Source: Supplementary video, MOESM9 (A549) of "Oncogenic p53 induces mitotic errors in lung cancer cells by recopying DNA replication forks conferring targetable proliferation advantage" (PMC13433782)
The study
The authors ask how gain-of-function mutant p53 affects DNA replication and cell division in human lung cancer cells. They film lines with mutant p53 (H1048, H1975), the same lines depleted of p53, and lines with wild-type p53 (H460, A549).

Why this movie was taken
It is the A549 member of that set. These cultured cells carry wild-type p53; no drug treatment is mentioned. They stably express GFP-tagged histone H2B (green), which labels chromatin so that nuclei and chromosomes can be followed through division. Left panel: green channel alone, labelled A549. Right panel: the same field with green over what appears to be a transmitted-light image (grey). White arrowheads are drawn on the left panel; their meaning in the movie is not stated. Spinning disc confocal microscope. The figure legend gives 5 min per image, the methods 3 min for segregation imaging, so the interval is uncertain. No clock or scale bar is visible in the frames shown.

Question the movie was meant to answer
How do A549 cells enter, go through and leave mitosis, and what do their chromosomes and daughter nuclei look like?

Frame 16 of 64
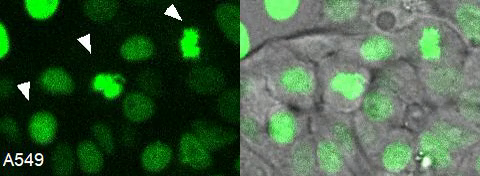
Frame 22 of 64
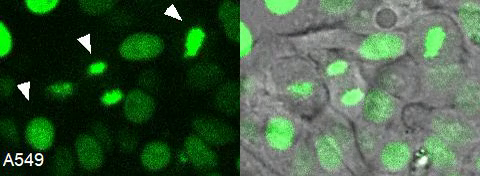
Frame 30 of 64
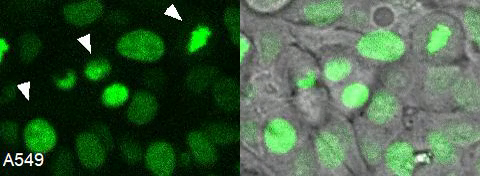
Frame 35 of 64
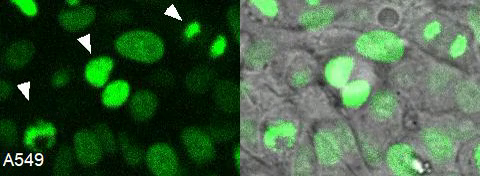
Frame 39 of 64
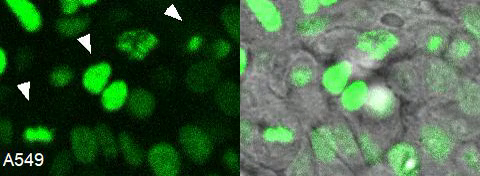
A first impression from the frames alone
Metaphase wait is either short or very long, although alignment is equally fast. Seen: two cells hold a compact plate for about 18 and 20 frames, while the others split after about four to six. All form a plate within two or three frames of nuclear envelope loss. No cell falls between the two groups. Known: the spindle checkpoint normally ends soon after the last kinetochore attaches. Inference: an occasional late or unstable attachment, or slow APC/C activation, may switch cells into a delayed state in a wild-type p53 line under identical conditions. The sample is small and the interval uncertain, so two classes may be chance.

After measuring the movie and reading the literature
Two of six cells pause long before splitting
In one field of A549 lung cancer cells, two of six dividing cells waited about 18 to 21 frames with their chromosomes lined up while the other four split after about 4 to 7, but six cells cannot show whether these are two kinds of cell or one wide spread, and the cause was not tested.

What could not be tested comes first. The cause of the delay needs a checkpoint or cyclin B reporter, brief checkpoint inhibition, lower light and hundreds of A549 divisions. None is in this movie. The one available test, for two separate classes, did not support them.

When a human cell divides, its chromosomes line up in a plate and then split. A checkpoint normally lets the split begin soon after the last chromosome is attached (established knowledge). In this field, 2 of 6 scored A549 cells waited far longer than the other 4.

The observation holds. Each cell formed its plate about two frames after its nuclear envelope broke down. Four split after about 5, 6, 6-7 and 4-5 frames. The right arrowed cell held its plate for 18-19 frames and the left for 20-21. Frames are not spliced or drifting, and both long plates stay visible in round cells. The long waits are 54-60 min at 3 min per frame or 90-100 at 5.

Two classes are not shown. Six draws from single-peaked models gave so large a gap with probability 0.05 to 0.32, and two edge cells could not be timed. In four other movies 0 of 6 mitoses had a long plate, but these are other lines with possibly other intervals.

The cause is untested. The right plate is broad, lumpy and turns about 40 degrees; the left carries a faint spike for part of its wait. Against reading these as unplaced chromosomes, my plate-end score was highest in a quick cell. Ordinary checkpoint variation is the likeliest inference, since metaphase length is tied to checkpoint and APC/C balance across cancer lines (PMC10907621). Light damage remains possible: 2 of the 3 brightest cells were slow. But the third was quick, and light slowed alignment in that study whereas alignment is quick here. A link between spindle position and anaphase is known in frog epithelium.

The source paper does not report the delay in the parts read. Fig. 5 shows one quick A549 division and plots errors, not timing. Fig. 7 times mitosis only in H1975. The supplement was read by keyword only, its pictures not viewed.

Verdict: a real three- to fourfold spread in metaphase wait among six neighbours, of a known kind. The next step is to count plate-to-split times in the authors' original 24-h recordings.

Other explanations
Likelihoods are judgement; causes can overlap. About 5% is left for none of these.

1. Light damage, worse in brighter cells (~15%). Not tested. For: light prolongs mitosis in spinning-disc H2B imaging (PMC10620154); the 2 long cells are among the 3 brightest before division (right ~225, left ~147; central ~210, E ~110, D ~100, F ~70-80; clipped, plane-dependent). Against: central, nearly as bright as right and brighter than left, split after 5 frames at the same time as right was waiting; E and F divided late and quickly; light slowed alignment in that paper, and alignment is quick here.

2. Spindle orientation or crowding delay (~12%). Not tested; spindle and cortex not imaged. For: right turned ~40 degrees during its wait, left tilted in its last two frames; spindle position and anaphase are linked in Xenopus epithelium (PMC5839792). Against: left kept within about 14 degrees for most of its wait.

3. Discrete two-state delay (~7%). For: 0 of 6 intermediate. Against: gap test, n=6, two untimed edge cells.

4. Extra chromosomes (~5%). DNA content not measured. For: right nucleus large (~1155 px). Against: E as large (~1080-1180 px) and quick; left ordinary (~780-850 px) and slow.

5. Focus, splice or drift artefact (~1%). Checks speak against it.

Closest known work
Nearest, opened in passages: PMC10907621. Same: per-cell metaphase-to-anaphase times by H2B/tubulin imaging, at least 50 cells per line, slow transitions tied to weak APC/C or persistent checkpoint signalling. Differs: compares lines; the passages returned did not mention A549. What is left as new: only that 2 of 6 untreated A549 neighbours waited three- to fourfold longer after equally quick alignment, an anecdote.

Opened in passages: PMC10620154, light prolongs mitosis in RPE1, with alignment slowed as well. PMC5839792, spindle position and metaphase length, Xenopus epithelium. PMC5732777, anaphase delay with PARP inhibitors; control median NEBD-to-anaphase 42 min.

Seen only as abstract opening: PMC4169584, Mad1 targeting re-activates the checkpoint in metaphase.

Eight searches showed no report of two metaphase-wait classes in untreated A549. They match titles and abstracts only.

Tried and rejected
- Frame duplication, splicing or drift: none found.
- Lost focus hiding an earlier split in the 2 long cells: plate present in every frame.
- Accumulated light alone: long cells divided early and late, and so did quick cells. Does not exclude light damage in susceptible cells.
- Brightness: not rejected as a contributor; 2 of the 3 brightest are long, but the third is quick.
- Nuclear size as sole predictor: E large and quick, left ordinary and slow.
- Plate-tip signal as a sign of unplaced chromosomes: came out against use; highest in the quick central cell, and -1 in left at frame 49 where a spike is visible.
- Two bright edge cells entering mitosis at ~26 and ~28: leave the field; nuclei there from 34 and 39 cannot be matched, so not counted.
- WI38: no chromatin label.

